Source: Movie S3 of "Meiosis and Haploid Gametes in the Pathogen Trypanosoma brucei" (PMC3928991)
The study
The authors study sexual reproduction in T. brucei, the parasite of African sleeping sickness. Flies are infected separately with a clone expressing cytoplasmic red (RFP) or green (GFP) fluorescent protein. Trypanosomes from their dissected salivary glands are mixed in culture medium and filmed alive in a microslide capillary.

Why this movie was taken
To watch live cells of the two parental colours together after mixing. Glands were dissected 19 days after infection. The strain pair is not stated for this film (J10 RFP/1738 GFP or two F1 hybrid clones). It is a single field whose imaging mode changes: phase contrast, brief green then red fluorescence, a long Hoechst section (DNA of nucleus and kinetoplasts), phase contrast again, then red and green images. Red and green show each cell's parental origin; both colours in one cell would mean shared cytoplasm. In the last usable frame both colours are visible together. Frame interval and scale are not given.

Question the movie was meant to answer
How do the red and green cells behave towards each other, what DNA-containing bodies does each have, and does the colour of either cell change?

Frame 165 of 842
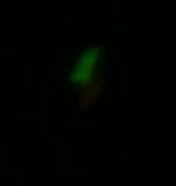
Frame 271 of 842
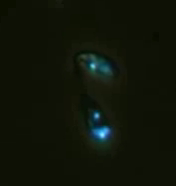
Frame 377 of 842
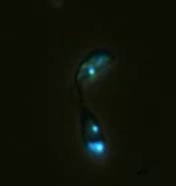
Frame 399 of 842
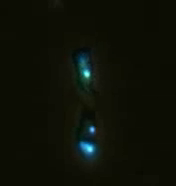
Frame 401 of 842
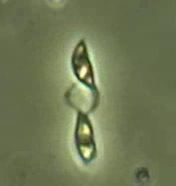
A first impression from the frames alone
Possible small, one-way gain of GFP by the RFP-parent cell. Frames: in the GFP image at 165 the RFP-parent cell is very faint and reddish-brown. At 829 it is about as faint but looks more olive, while the GFP-parent cell is about 40% dimmer by the notes. At 841 its signal relative to its partner is slightly higher (about a third against a quarter) and its body looks orange. Established: a soluble protein passing through a narrow pore would give a slow partial gain in one cell and a loss in the other. Inference: a trace transfer could look like this, so 'no colour change' may be too firm. RFP bleaching, a higher background, exposure changes, frame blending and Hoechst leakage are at least as likely.

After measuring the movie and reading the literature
Red parasite: no demonstrable gain of green protein
In one filmed pair of mating-type trypanosomes, the red cell looks slightly greener late in the film, but filter and exposure changes and fading can account for it, and without an unpaired red cell for comparison a very small leak of green protein can be neither shown nor ruled out.

The deciding control is missing: no film of this paper shows an unpaired red cell under the same exposures, and raw channels are not available. What follows concerns one pair in one film.

A GFP-expressing and an RFP-expressing trypanosome from tsetse salivary glands hold each other by their flagella. Does the red cell take up a trace of GFP?

Seen. In GFP-filter images the red cell has 10.8 and 11.3 green levels early (165, 167) and 10.4, 14.2 and 14.0 late (829, 835, 837). Its ratio to the green cell rises in 3 of 3 late frames, from 0.25-0.31 to 0.35-0.46. The olive hue is real, since red falls. So the observation stands in part.

The orange body at 841 is not a change from 165. The same orange body with yellow spots is present at 175-179, before the long Hoechst section, and the spots match the nucleus and kinetoplast. This fits a multi-band filter, such as the triple-pass filter named for Movie S2. Compared within that mode, the red cell's green is 19.0 and 18.9 early and 18.9 and 18.0 late, and its ratio to the partner falls, in 2 of 2 late frames. This speaks against transfer.

Against my reading. Small boxes between the DNA spots do rise in those frames, from about 15 to 17-21, with a background up from 2 to 13. At 829 red and partner green both drop by about half, so that frame may be dimmer and its lack of rise proves little. Scaled by red or by partner, green there should be 6-7, and 10.4 is seen; at 835, 10-12 against 14.2. The partner's total green recovers at 835, so its dimming at 829 is not protein lost to the neighbour, nor clean evidence of bleaching.

Untested. A residual green of a few levels may be autofluorescence, stray light, compression or Hoechst made green by UV, which is documented, or a trace of GFP. The absolute rises come only where the background also rose 5-6-fold. No red appears in the green cell at 171/173; the trace at 831 is a blended frame.

Context. The paper says this pair does not exchange cytoplasm. Its Fig 2B shows what exchange looks like: plainly green, orange cells beside a red one with almost no green. Flagellar fusion in cultured forms equalises GFP in 2-3 minutes and works both ways.

Verdict: a real shift in ratio and hue, most likely of imaging origin; transfer is not supported, and a tiny leak is not excluded.

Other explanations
1. Trace one-way GFP transfer (about 5%). For: ratio up in 3 of 3 late GFP-filter frames, residual of about 2-5 levels above prediction. Against: no rise in 2 of 2 late mixed-mode frames by whole-cell core; absolute rise only where background also rose; no RFP in the GFP cell. In culture, flagellar fusion equalised GFP in about 2-3 min and was bidirectional (PMC4870996), but those are midgut-type cells.
2. Hoechst leakage or UV-made green Hoechst as main cause (about 15%). For: spots in mixed-mode frames lie at the Hoechst nucleus and kinetoplast positions; UV gives a blue-excited green form in proportion to dose (PMC4246133). Against: at 829/835 the green peak is 11-17 px from the tip, between nucleus and kinetoplast, so a DNA source is not shown; the exact Hoechst dye used here is not stated in the passages read.
3. Frame blending: shown for 831, likely for 169, 833 and 837; does not explain 829 or 835.
4. Compression blocks: visible round the cells, plausibly worth a few levels; not measured.

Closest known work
Nearest: PMC3928991 (source, opened) reports this pair as not exchanging cytoplasm; nothing new is left except a measurement with its limits.
PMC4870996 (opened, passages): cytoplasmic GFP and DsRED pass between procyclic cells by flagellar membrane fusion; differs in being bidirectional, rapid and in cultured midgut forms.
PMC11796343 (opened, passages): flagellar fusion marked in fly midgut and proventriculus; none found in salivary glands, where infections were few.
PMC6320599 (opened, passages): review; exchange within about an hour.
PMC4955137 (opened, passages): hybrids in flies, no live transfer.
PMC4246133 (opened, passages): UV converts Hoechst 33258 to a green form.
PMC6392149 (abstract only): the same effect mimics GFP signal.

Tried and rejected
841 against 165: rejected, different imaging modes. First box and spike-in test at 829 (limit near 5%): withdrawn, since green varies from 6 to 14 along the cell; no firm detection limit is claimed, a leak worth a few levels would be missed. 'Partner lost green, red cell gained none, so no transfer': dropped as a proof, because the partner recovers at 835. A box labelled 'nucleus' at 829/835: not on the Hoechst position, so not used. Movie S2 as bleed-through control: partner halo. Gamma 2.2 linearisation makes the ratio rise larger (0.02 to 0.08), true gamma unknown.

